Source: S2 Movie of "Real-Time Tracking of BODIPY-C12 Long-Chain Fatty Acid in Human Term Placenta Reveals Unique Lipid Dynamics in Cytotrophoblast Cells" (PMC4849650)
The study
The authors add a fluorescent long-chain fatty acid analogue, BODIPY-C12, to living explants of human placenta collected at cesarean section, and to isolated trophoblast cells, and follow its uptake and storage. From the maternal side inward, the placental barrier consists of syncytiotrophoblast (a fused layer), cytotrophoblast cells, a basal lamina and fetal capillary endothelium.

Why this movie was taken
It gives a larger field of view of the explant live imaging than S1 Movie. No inhibitor is mentioned. Green is BODIPY-C12 (2 µM final); red is LipidTOX Deep Red, a stain for neutral lipids, including lipid droplets; overlap looks yellow. In the paper's similar images, dark round holes are unstained nuclei. Single panel, resonant scanning confocal, 60× objective, 37°C, one image every 20 s for 30 min. The focus also moves through the villus at 0.2 µm per min, so some shape changes may come from depth. White arrowheads are the authors' annotations. Clock in min:sec; scale bar 5 µm.

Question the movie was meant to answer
Where in the villus does the fatty acid signal appear over 30 min, and how does it relate to the neutral lipid stain?

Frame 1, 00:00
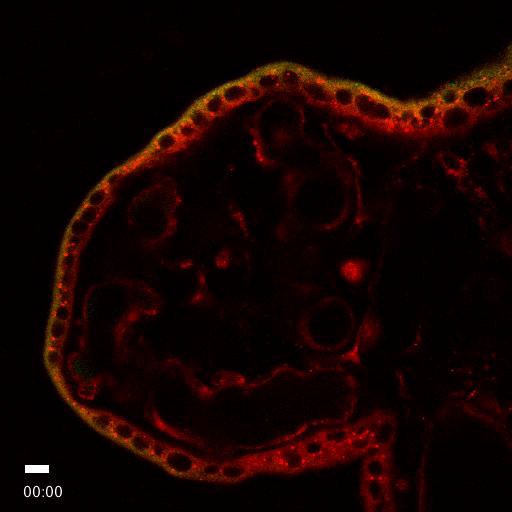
This is a cross-section of a living term villus, the unit through which the fetus draws nutrients from maternal blood. The outer rim is trophoblast: a fused syncytiotrophoblast with its nuclei as unstained holes, and probably some cytotrophoblasts beneath, not separable here. Inside, LipidTOX faintly outlines rounded and elongated profiles that are most likely fetal capillaries, with stromal cells between them.

Maternal fatty acids normally enter the syncytiotrophoblast across its microvillous surface, are activated to acyl-CoA, and are then oxidised, esterified into phospholipid or triglyceride, or passed to the fetal circulation. BODIPY-C12 tests where a newly arriving fatty acid goes, and LipidTOX shows whether it joins neutral lipid stores.

Uptake appears to have begun already, since BODIPY-C12 forms a thin band along the maternal-facing edge while the basal side of the same layer shows mainly LipidTOX. Bright LipidTOX puncta between the nuclei suggest lipid droplets that predate the tracer; its diffuse signal probably includes other membranes. BODIPY-C12 is nearly absent from the core, apart from a trace within a few vessel-like profiles that could be autofluorescence. It is also weak where the epithelium folds against a neighbouring branch, perhaps because tracer reaches that sheltered surface late.

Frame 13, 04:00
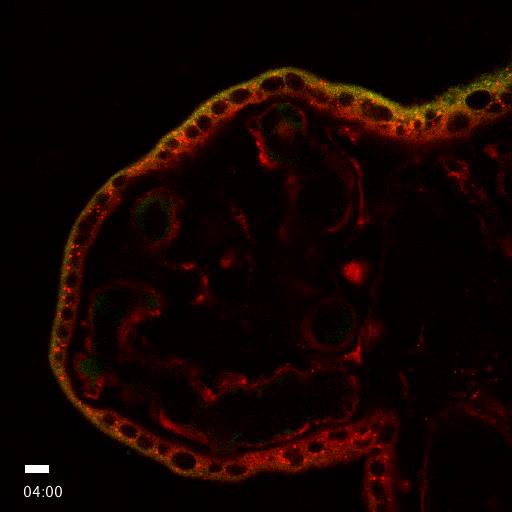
BODIPY-C12 is now accumulating in the fetal capillaries, so within minutes the tracer has reached the far side of the barrier. The rise is gradual and occurs in several vessel profiles, clearest in those near the trophoblast and still faint in the large vessel and a deeper round one. This makes my earlier autofluorescence suggestion unlikely as the main explanation, and the slow focus drift alone would not readily brighten so many vessels together.

In the clearest profile the tracer lies just inside the LipidTOX outline around a dark centre, which could mean endothelium or material lining the lumen. The stroma between stays dark, perhaps because fatty acid crosses it dilute and protein-bound, then concentrates in lipid-rich membranes. Entry through cut vessel ends of the explant is another possible route.

In the trophoblast, BODIPY-C12 strengthens modestly on the maternal side, while the LipidTOX puncta show no clear tracer, so storage is not yet evident. The sheltered fold still lags.

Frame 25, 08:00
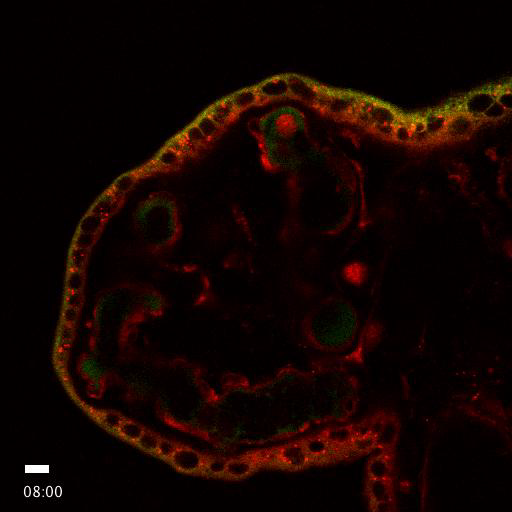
The fetal capillaries keep gaining BODIPY-C12 while the exposed trophoblast rim changes little, so the rise beyond the barrier is outpacing any net build-up in most of the outer layer. This would fit fatty acid passing through the trophoblast nearly as fast as it enters, though entry through cut vessels remains possible. The sheltered fold is the exception: its tracer rises by about half over these four minutes, as expected if supply reaches it late. The vascular gain is steady and clearest in the capillary beneath the apical bend and in the deeper round vessel. The large vessel remains faint and the stroma dark.

In the deeper vessel, BODIPY-C12 now spans the interior, so my wall-lining interpretation does not fit every profile. Its roughly 9 µm width could hold a blood cell taking up tracer, but obliquely cut endothelium or lumen contents are also possible. Under the bend, tracer surrounds a round LipidTOX-rich body, perhaps a cell, whose sharpening may partly reflect focus drift.

Trophoblast LipidTOX puncta still lack obvious tracer, so transfer is visible before storage.

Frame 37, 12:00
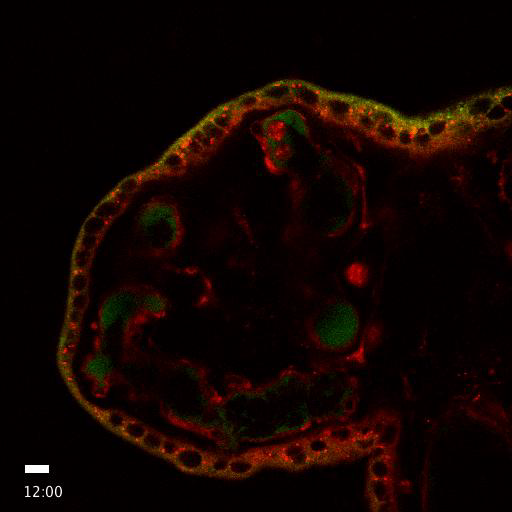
The fetal capillaries are still drawing in BODIPY-C12, and the tracer settles unevenly within them. It fills the deeper round vessel evenly, from its centre out to the LipidTOX-stained wall, so there it is in the luminal contents, probably plasma. It also fills much of the curved vessel, thickens to a crescent on one side of the ring-shaped profile, and forms a thin, patchy lining in the large vessel that had lagged. The wide profile below the apical bend also gains a faint lining. The crescents beside dark spaces could be endothelium cut obliquely, or labelled plasma squeezed aside by unlabelled blood cells.

Under the bend, the LipidTOX-rich body fades within about 80 s, and two others come into view nearby over the next minutes. The programmed focus drift over 80 s is only about 0.3 µm, so drift alone is a poor explanation; I now favour loose cells shifting in the lumen, though local tissue movement is possible.

The exposed trophoblast rim changes little and its LipidTOX puncta remain without clear tracer, while the stroma stays dark. The sheltered fold goes on gaining slowly. Net accumulation is therefore still mainly vascular, by whichever route the tracer entered.

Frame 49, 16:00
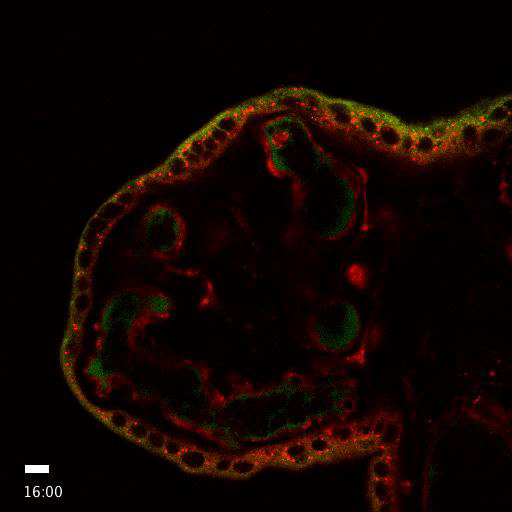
The fetal capillaries now show tracer pushed aside within their lumens, as if unlabelled blood cells were displacing labelled plasma. The deeper round vessel stays evenly filled until 14:40; an off-centre dark space then opens within about 40 s and leaves a crescent of BODIPY-C12. The LipidTOX-stained wall keeps its position and diameter, and the programmed focus drift in that time is only about 0.13 µm, so a cell moving into the section explains this better than a change of depth through the wall. Rapid loss of tracer is possible but less likely, since the remaining crescent stays bright. My suggestion of a single tracer-filled blood cell is therefore weaker.

A dark oval also opens inside the filled curved vessel. The ring-shaped profile changes from a crescent to a nearly closed ring, and the wide profile gains a continuous-looking lining that joins it to the capillary under the apical bend. Those linings could be endothelium, or plasma around packed cells.

Under the bend, one of the two LipidTOX-rich bodies disappears and the other shifts, consistent with loose cells.

Trophoblast BODIPY-C12 begins to climb again, slightly, near the apical dip, with a few bright puncta there. Most LipidTOX puncta still lack clear tracer, so storage remains unproven.

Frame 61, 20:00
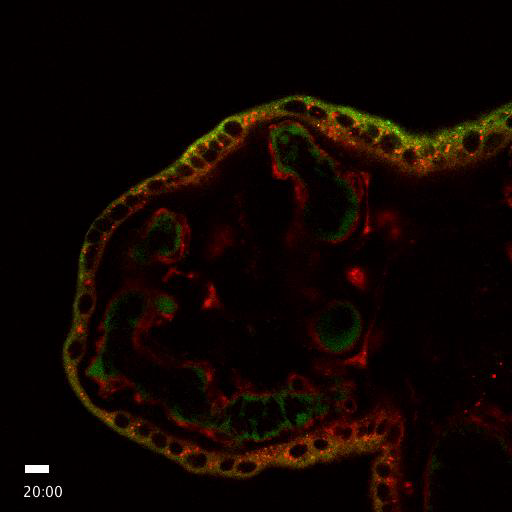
The trophoblast is now gaining steadily, and its first store-like spots appear. Near the apical dip BODIPY-C12 brightens on the maternal side and reaches between the nuclei, with small tracer puncta close to the maternal surface that mostly lie apart from the LipidTOX puncta and could be vesicles. On the basal side of the same region, from about 18:00, a few small puncta carry both tracer and LipidTOX. This is the first hint of new fatty acid joining neutral lipid, probably as triglyceride in droplets, although new depth may have brought some into view. LipidTOX puncta between the nuclei still show no clear tracer.

In the large fetal vessel, tracer roughly doubles and its strands sharpen from about 18:00 into a network around dark rounded spaces some 4–6 µm across. That fits packed, unlabelled fetal red cells with tracer in the plasma between them or on their membranes, although a grazing cut through endothelium could look similar. The curved vessel meanwhile loses much of its filling and keeps mainly a lining, so tracer is being rearranged as well as gained. A large vessel in the neighbouring branch begins to show a faint lining.

Under the apical bend, the remaining LipidTOX-rich body fades over about 2 min, and tracer-outlined contents occupy that end, consistent with loose cells or a changing optical section. The stroma stays dark.

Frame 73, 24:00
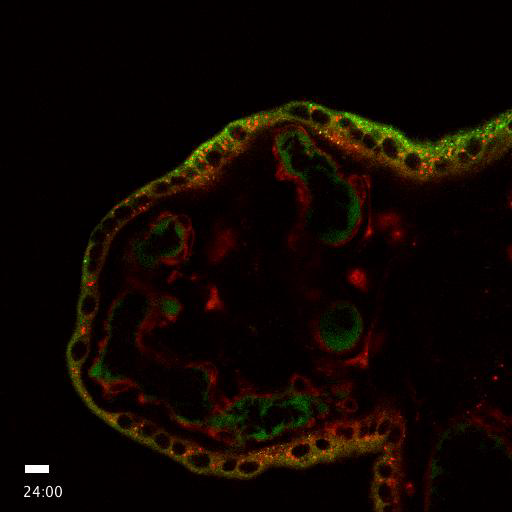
The trophoblast keeps gaining: near the apical dip and along the adjoining bend, BODIPY-C12 brightens and spreads inward between the nuclei. The sheltered fold, which began almost without tracer, gains at least as much in proportion, so it is catching up with the exposed surface. The small basal puncta carrying both tracer and LipidTOX become more numerous beneath the dip, and a few appear at a second basal site beyond the bend, which strengthens the case for new fatty acid entering droplets. Most LipidTOX-rich puncta between the nuclei still lack clear tracer, and chance overlap or new depth could account for some of the double-labelled ones.

The fetal capillaries change in different directions. The large vessel gains about 40% as its network breaks into thicker patches, while the curved vessel loses a similar share and keeps only a lining. Under the bend, a rounded tracer-bearing body gives way to an irregular lining by about 22:40. These changes suggest shifting luminal contents, though depth contributes. The deeper round vessel partly refills with diffuse tracer, as expected if an unlabelled cell is leaving the section and labelled plasma returns. The stroma stays dark.

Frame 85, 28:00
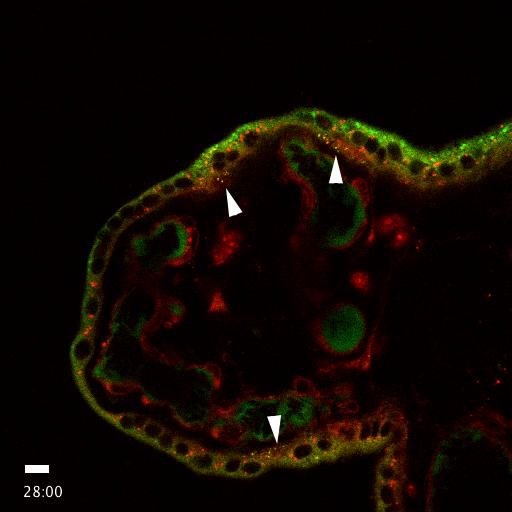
The trophoblast now appears to be storing some of the new fatty acid: small puncta carrying both BODIPY-C12 and LipidTOX sharpen along its basal side, beneath the nuclei. They cluster in three separate patches, marked by the authors' arrowheads from 25:00, and persist between images, so chance overlap is less likely than I suggested, although 0.8 µm of focus drift may bring some into view. They are probably lipid droplets receiving newly esterified tracer. Their patchy basal position suggests cytotrophoblasts beneath the syncytium. No marker confirms this here, but in the study's closer movie (S1 Movie) cells the authors identify as cytotrophoblasts gain tracer puncta from about 13 min, while LipidTOX puncta in the syncytiotrophoblast take up very little.

Many larger LipidTOX puncta between the nuclei still lack clear tracer, so older stores there show little sign of taking it up, although their strong stain could mask a small amount. Near the apical dip, the maternal side stays strongest in BODIPY-C12, with separate tracer-only puncta, but its rise is levelling off while the sheltered fold still climbs.

The deeper round vessel refills almost evenly, which favours labelled luminal contents. The ring-shaped profile brightens clearly, while the large vessel's network loosens without net gain, so vascular tracer is redistributing or changing with depth rather than rising everywhere.

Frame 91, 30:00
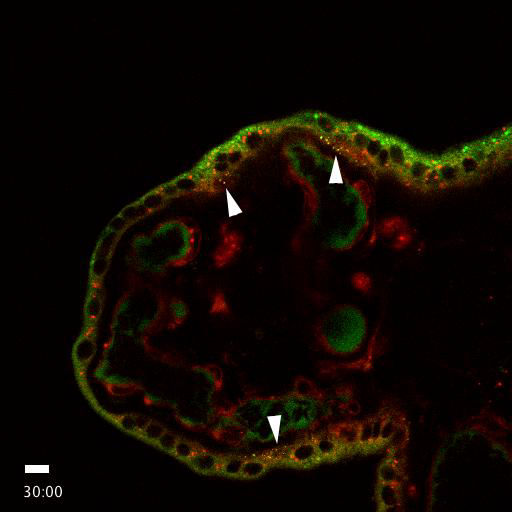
The villus has largely settled into two destinations for the new fatty acid: fetal vessels and a few small trophoblast stores. The puncta carrying BODIPY-C12 and LipidTOX persist in the three marked basal patches without obvious spread. Little change in two minutes is not surprising, since similar droplets in S1 Movie brighten over roughly ten minutes. Most larger LipidTOX puncta between the nuclei still lack clear tracer. The sheltered fold, almost empty at the start, now holds about as much tracer as the exposed rim beside it, which fits late supply to that surface rather than a lasting inability to take up fatty acid.

The deeper round vessel does not stay evenly filled: an off-centre dark space opens within about 20 s at 28:20 and partly refills by 30:00. This repeat of the earlier event again suggests an unlabelled cell shifting through labelled plasma. With no circulation in an explant, tracer reaching a lumen probably lingers there. The ring-shaped profile regains a more complete lining, and the capillary beside the opposite rim shows tracer around rounded dark spaces, perhaps unlabelled blood cells, though focus drift could contribute.

The stroma remains dark. The movie therefore shows vascular accumulation before visible trophoblast storage, but cannot exclude entry through cut vessels or, by itself, identify the storing cells.

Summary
In a term villus, fatty acid from maternal blood crosses trophoblast and fetal endothelium, and the trophoblast can also store some as neutral lipid. At 00:00 BODIPY-C12 already forms a thin band on the maternal side of the trophoblast, while the core is nearly dark. By 04:00–08:00 the fetal vessels gain tracer, first near the trophoblast and then in a deeper round vessel; the large vessel rises slowly, mostly after 16:00. Some tracer is clearly in lumens: the round vessel is evenly filled by 12:00, then dark rounded spaces open inside it at 14:40 and 28:20 and it refills between, as if unlabelled blood cells shift through labelled plasma. Wall uptake is also likely but not separable. With no circulation, tracer may linger. Trophoblast tracer is nearly level from 08:00 to 12:00, climbs from about 14:00, and roughly doubles by 30:00. It stays strongest near the dip in the maternal surface, while a sheltered fold, almost empty at first, catches up with the rim beside it. Small puncta carrying both BODIPY-C12 and LipidTOX appear from about 18:00 and persist in three basal patches to 30:00, probably as lipid droplets receiving esterified tracer. The stroma stays dark. Six micrometres of focus drift makes individual shape changes uncertain.

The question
The movie answers this partly. Location is clear at the tissue level: BODIPY-C12 starts along the maternal edge of the trophoblast (00:00), appears in fetal vessels (from 04:00), and later strengthens in the trophoblast (from about 14:00). The relation to neutral lipid is less certain. Vessel tracer mostly lies inside LipidTOX-outlined walls, and many larger trophoblast LipidTOX puncta lack clear tracer. Overlap is limited mainly to small basal puncta, seen from about 18:00 and best at 28:00–30:00. Diffuse overlap is harder to read, because LipidTOX in the rim fades by about 40% while tracer rises. The basal position suggests cytotrophoblasts; no marker shows this here, but S1 Movie, where the authors trace the syncytiotrophoblast–cytotrophoblast boundary, places tracer-filled droplets in cytotrophoblasts and very few in syncytiotrophoblast. The movie cannot show whether vascular tracer crossed the barrier or entered through cut vessels, nor whether it is still free fatty acid.

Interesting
1. LipidTOX-rich stromal bodies stay without visible tracer between labelled trophoblast and vessels. They could be macrophages or other stromal cells with little access to, or uptake of, fatty acid. The absence is clear, their identity a guess. Macrophage markers and tracer added to isolated stromal cells would test this.

2. Vessels lying under early-labelled trophoblast fill early, while the large vessel beside the sheltered fold, and a vessel in the neighbouring branch that lines with tracer only after about 15:00, fill late. This hints at local passage through the overlying trophoblast rather than entry through cut ends, but the deeper round vessel fills early although it lies far from the surface. I am only moderately confident. Sealing cut ends, or adding a tracer that cannot cross trophoblast, would test it.

3. The villus cross-section shrinks as the maternal surface near the bend moves inward by roughly 8–14 µm and the exposed side by 5–7 µm, while the sheltered side stays in place and the deeper round vessel shifts about 3 µm. Contraction or fluid loss is possible, but focus drift through a curved tip may explain it. I am unsure. Repeated z-stacks, with and without a contractility inhibitor, would distinguish these.

